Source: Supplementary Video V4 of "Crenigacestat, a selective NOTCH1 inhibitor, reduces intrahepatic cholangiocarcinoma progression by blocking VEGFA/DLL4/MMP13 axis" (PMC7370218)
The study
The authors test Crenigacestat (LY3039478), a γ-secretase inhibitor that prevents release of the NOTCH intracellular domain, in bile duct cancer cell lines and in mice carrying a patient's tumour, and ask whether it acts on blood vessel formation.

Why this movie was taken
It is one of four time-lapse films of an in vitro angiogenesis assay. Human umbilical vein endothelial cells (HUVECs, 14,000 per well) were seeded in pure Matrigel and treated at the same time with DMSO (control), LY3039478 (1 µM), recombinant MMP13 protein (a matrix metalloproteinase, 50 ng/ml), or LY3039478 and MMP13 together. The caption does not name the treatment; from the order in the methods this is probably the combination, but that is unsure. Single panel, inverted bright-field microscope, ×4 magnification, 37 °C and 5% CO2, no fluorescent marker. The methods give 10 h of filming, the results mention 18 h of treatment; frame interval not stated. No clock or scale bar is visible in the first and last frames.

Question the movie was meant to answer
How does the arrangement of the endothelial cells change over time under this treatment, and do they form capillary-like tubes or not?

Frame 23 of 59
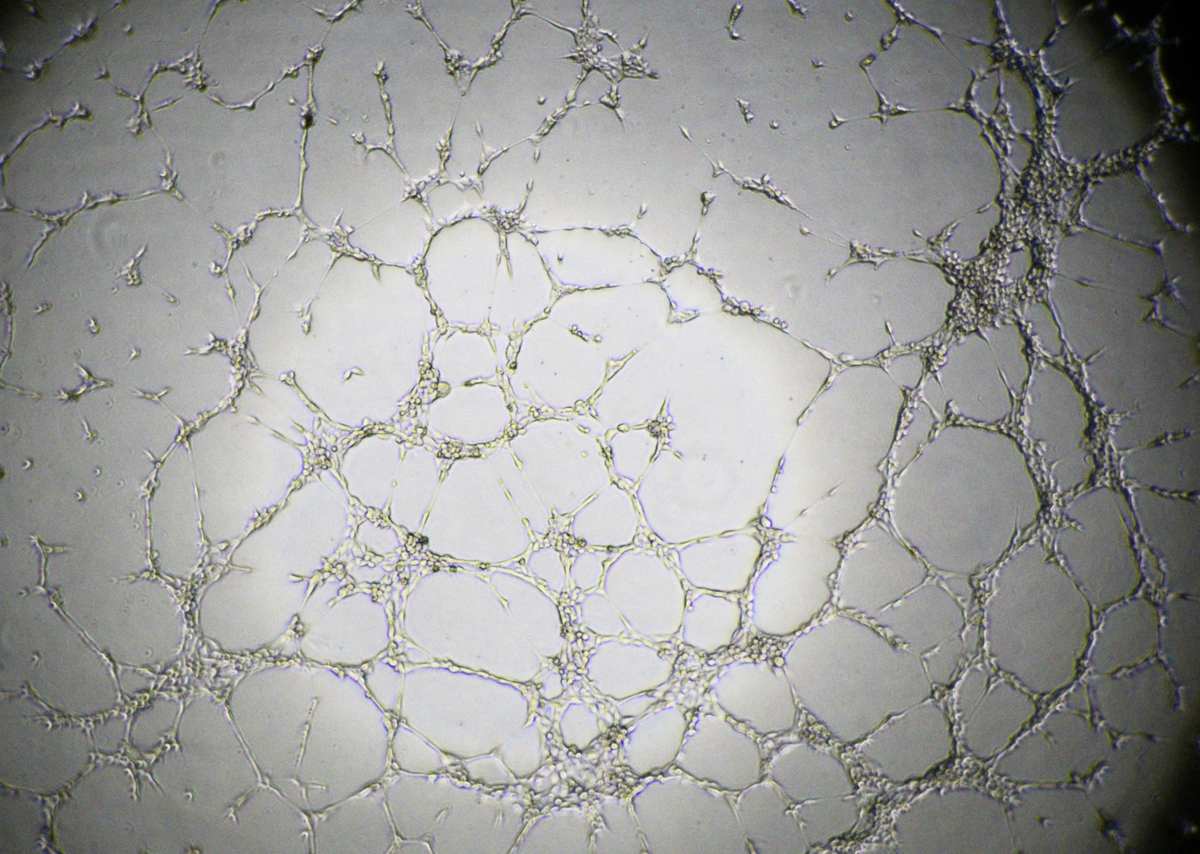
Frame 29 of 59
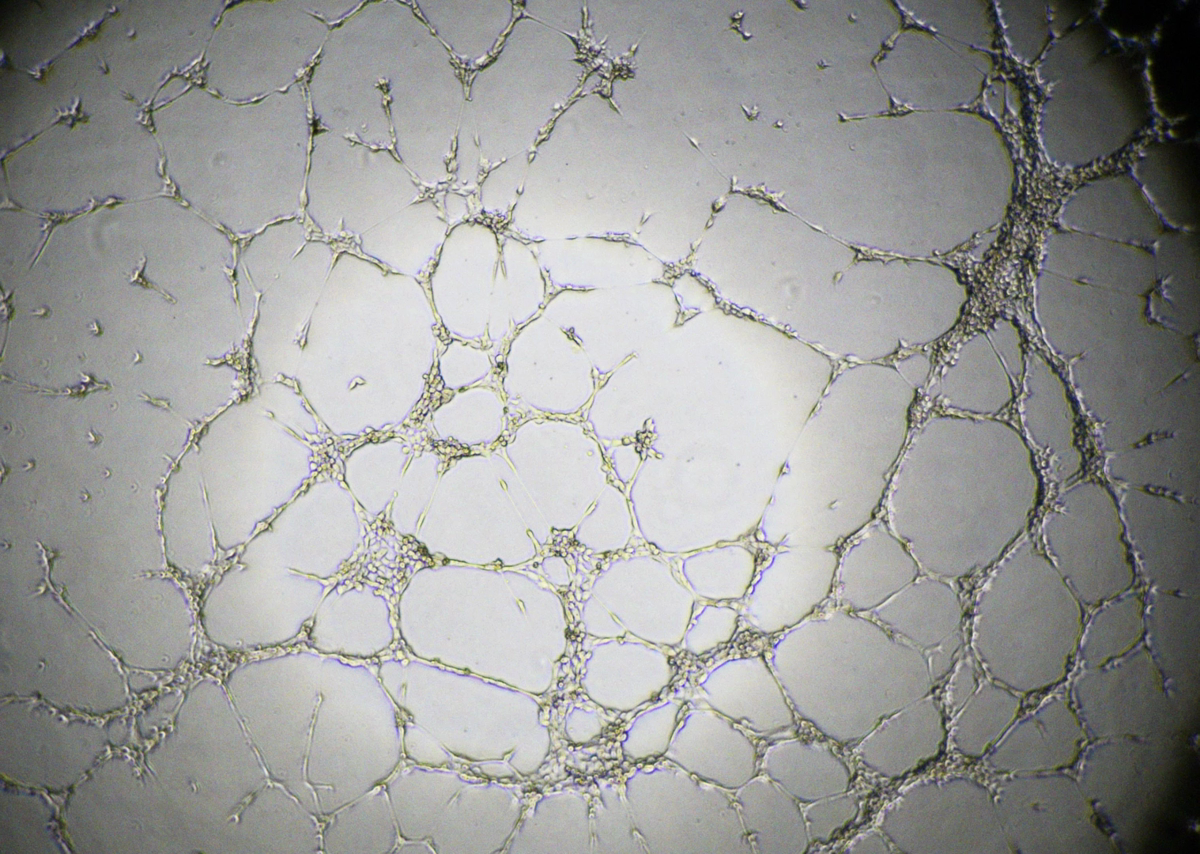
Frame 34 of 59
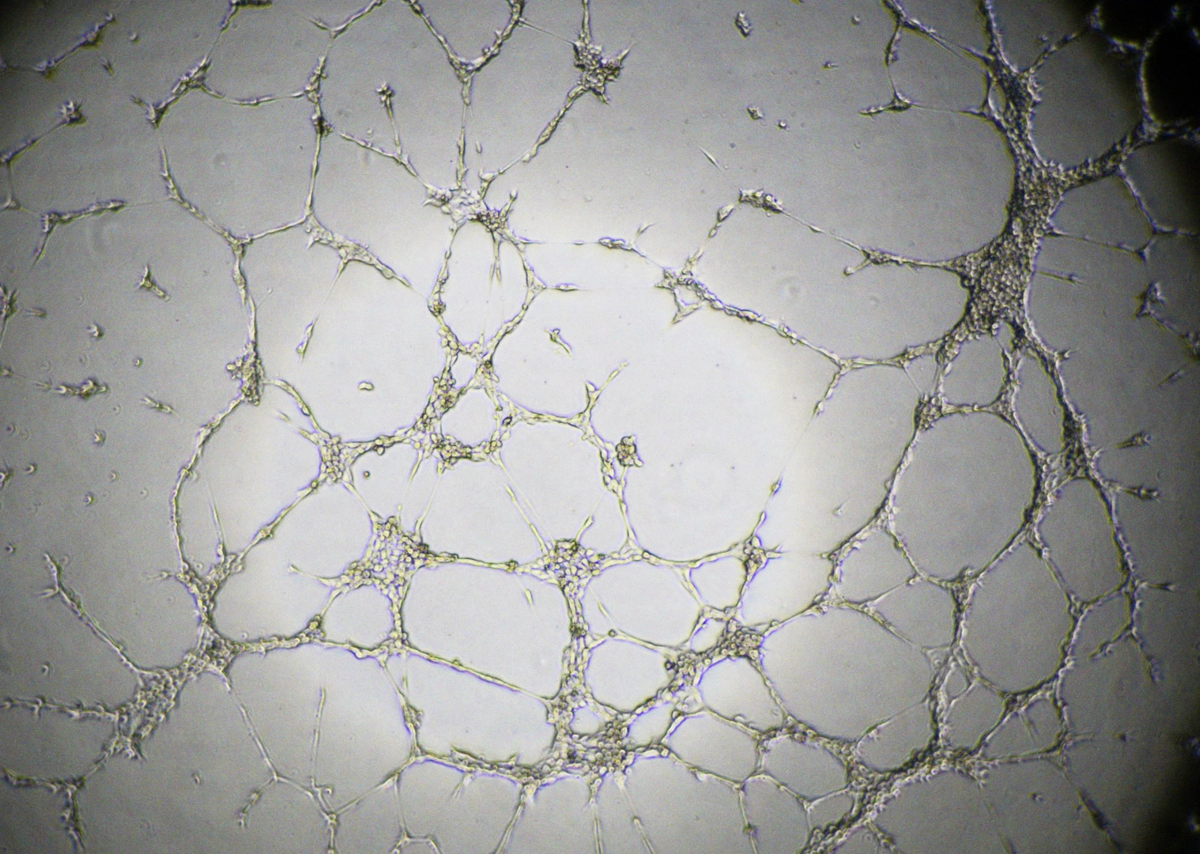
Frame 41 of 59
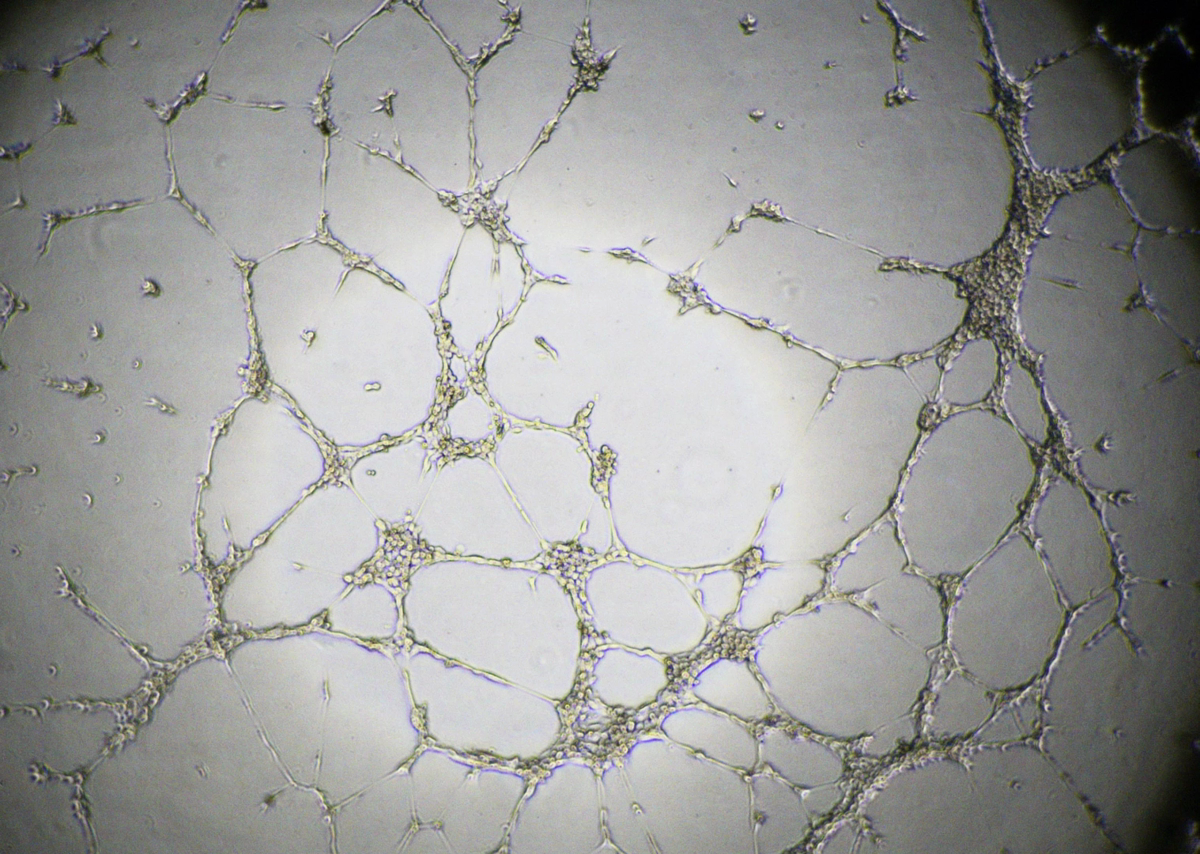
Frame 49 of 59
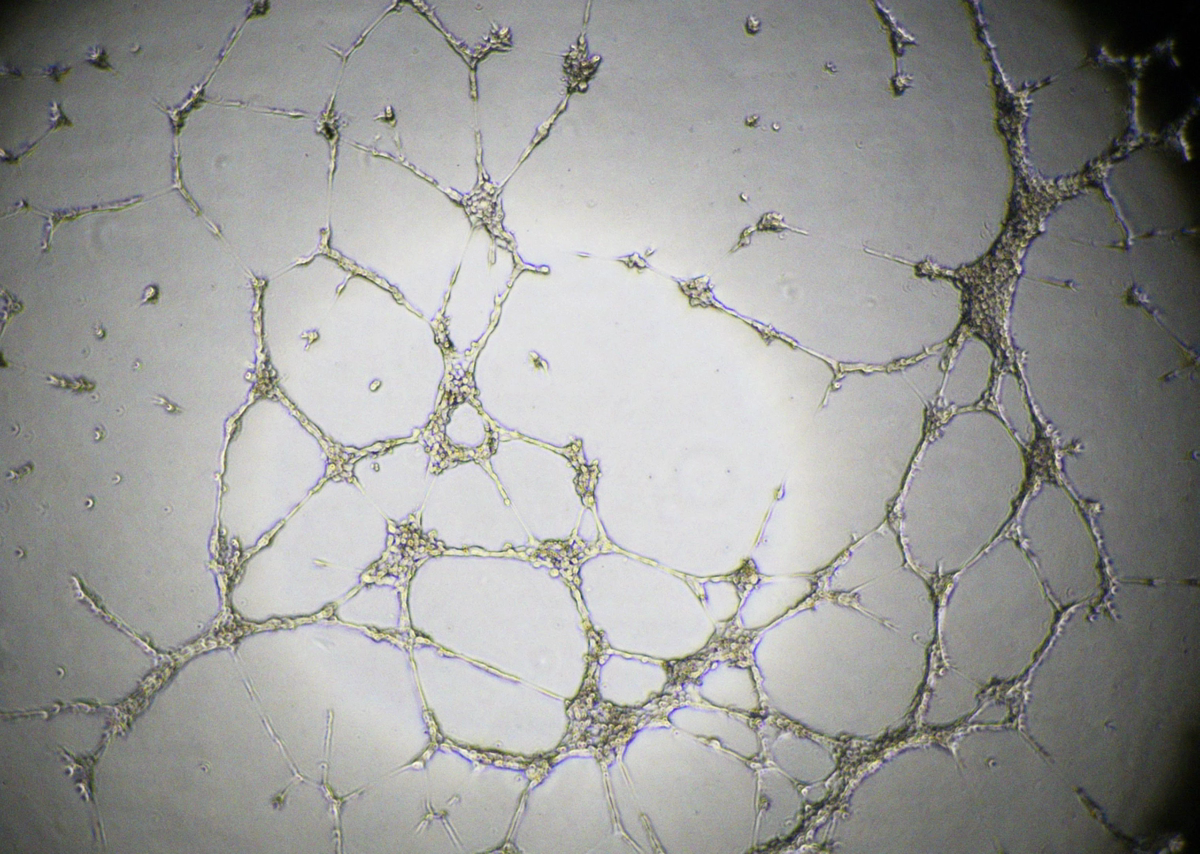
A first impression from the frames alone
One span cycles between bare thread and cell-filled cord, and the thread precedes the cord. Seen: from about frames 20–25 a fine straight line with one or two aligned spindle cells crosses this gap, well before the chain described in note 5. Cells populate it by about 32–37. Its lower half is nearly bare by 45–50, with a cell at the tip of the stump, and it is occupied to the lower node again by 55–57. The same line therefore seems to be used for building, emptying and rebuilding. Inference: a durable physical track (drawn-out processes, aligned gel fibres or deposited matrix) may store the position of a link after cells leave, so counting tubes at one time point would misread a reversible state as loss. Known: endothelial traction can align matrix and guide cells, but bright-field does not show what the thread is made of.

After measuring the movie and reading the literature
Cells leave and refill one thin bridge
In a dish of blood-vessel cells on gel, one strand between two cell clusters twice thinned to a hair-fine thread and then thickened again along the same line, so a still picture may count a thin link as a lost one.

Endothelial cells on Matrigel pull themselves into a net and then coarsen it. The first reader saw one strand form as a bare thread, fill with cells, empty and fill again, and suggested that a durable track remembers the link.

What the idea most needs, a label showing whether the thread is cell or matrix, or a cut thread, cannot be had from these films. And the early history is different from the reader's. Two nearly parallel lines cross the gap: a bare thread on the right and a line with spindle cells on the left. They close from 36.5 px apart at frame 12 to 6.5 px at frame 38, after which one remains. The later cord lies on the left trace, with its upper end on the right line's old stalk. On both lines elongated cells came before the bare thread.

The cycling itself is seen: two episodes on this one strut. Its middle goes from filled (frame 20) to thread (24-30) and back (36-44); then its lower part thins (46-50) and refills (57-59). Against bare gel the middle thread is clearly present, but the lower thread at frames 46-48 is close to background, so its persistence there rests on the eye and on an unbroken peak position. During the refill the segment shortened by about a tenth while its signal rose several-fold, from the tip-cell side towards the node, as if a cell were extending along the line.

A strut in V2, the drug-alone film by match to Fig. 6d, is the cleaner case: 38-43, then 11-14, then 37, always above background, while its length did not fall. In V3 a strut fell to background and recovered only partly in the last frame. In V1, the control, a cell slid off and left a thread that faded without refilling. In all, 2 of 6 hand-picked struts refilled clearly. One film per condition allows no comparison of treatments.

My best reading is a stretched living link: cell processes, perhaps with pulled gel, that thin and thicken as cell bodies move. This is inference. A cell-free track, or a link broken and remade on the same line, is not excluded.

The source paper reports only end-point network measures. The nearest work already notes that thin stretched HUVECs are mistaken for breaks; others report cells following strain lines in a model and narrow strands breaking on Matrigel. What is left is one span followed through two rounds of thinning and refilling: a modest new case of known behaviour.

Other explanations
1. Durable acellular matrix track storing the link (the reader's idea), about 0.15. For: straight thread left after a cell slides off in V1, visible by eye to about frame 21; published matrix ribbons and strain lines. Against: cells come first; thread ends stay attached to cells and drift with their nodes; V1's thread fell from 6-10 (frames 10-14) to background by about frame 17 and was not reused. Not excluded. 
2. Thickening only because the gap shortens, about 0.05 as whole cause. For: ring-to-node distance about 96 to 73 px (frames 46-59). Against: the refilled segment shortened about 10% while its signal rose several-fold; V2 refilled while its strut went from about 60 to 72 px. 
3. Link truly broken and remade along the same line, about 0.07. For: main-movie lower thread is near background at 46-48. Against: line visible by eye and peak position unbroken. 
4. A different line taking over: true for early line A versus the cord; not for the second cycle. 
5. Focus, drift or display artefact, below 0.03.

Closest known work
Nearest: PMC12074657 (opened, passages). HUVEC networks on Matrigel filmed 24 h; branches merge during remodelling, and thin stretched-out cells are misread as background, giving false breaks the software must close. This already covers the counting warning and merging. Left as new: following one span through two rounds of thinning and refilling. 
PMC4133044 (opened, passages): in a model, cells follow stretch lines across a lacuna; cites matrix ribbons radiating from endothelial cells in Matrigel; states that dynamic reconnection was seen in bovine but not in HUVEC cultures. Different: model and bovine cells, no reuse of one link. 
PMC6834294 (opened, passages): cells and Matrigel move as a contractile composite; long narrow clusters eventually break and retract. Reports loss, not recovery. 
PMC6863948 (opened, passages): empty basement-membrane sleeves in cornea not reused after 30 days, partly regressed vessels recover. Analogy only.

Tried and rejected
One line used throughout: rejected (two converging lines to frame 38). Thread before cells: rejected for A and B. Pure shortening: insufficient. 
Bare-gel null: supports the mid-part cycle and V2; at frame 48 does not separate the main lower thread from background. 
V3 upper strut: 23-26 (frames 36-39), 3.5 at 48 (nulls 4.7-4.9, so at background), 14.8 at 58 (nulls 7.7, 3.7): partial late recovery, one frame; I had first called it no refill. 
V1: 24-38 (frames 7-9), 6-10 (10-14), about 0-3 from 15: no refill; my first wording of at least ten frames of persistence holds by eye only. 
Second main span: thickens at 46-52 as clusters close, then merges. 
V2 upper-half tracking failed at frames 57-58, so unused. Some nulls on main B at frames 24-28 touch neighbouring cells (9-13). One film per condition: no treatment comparison.

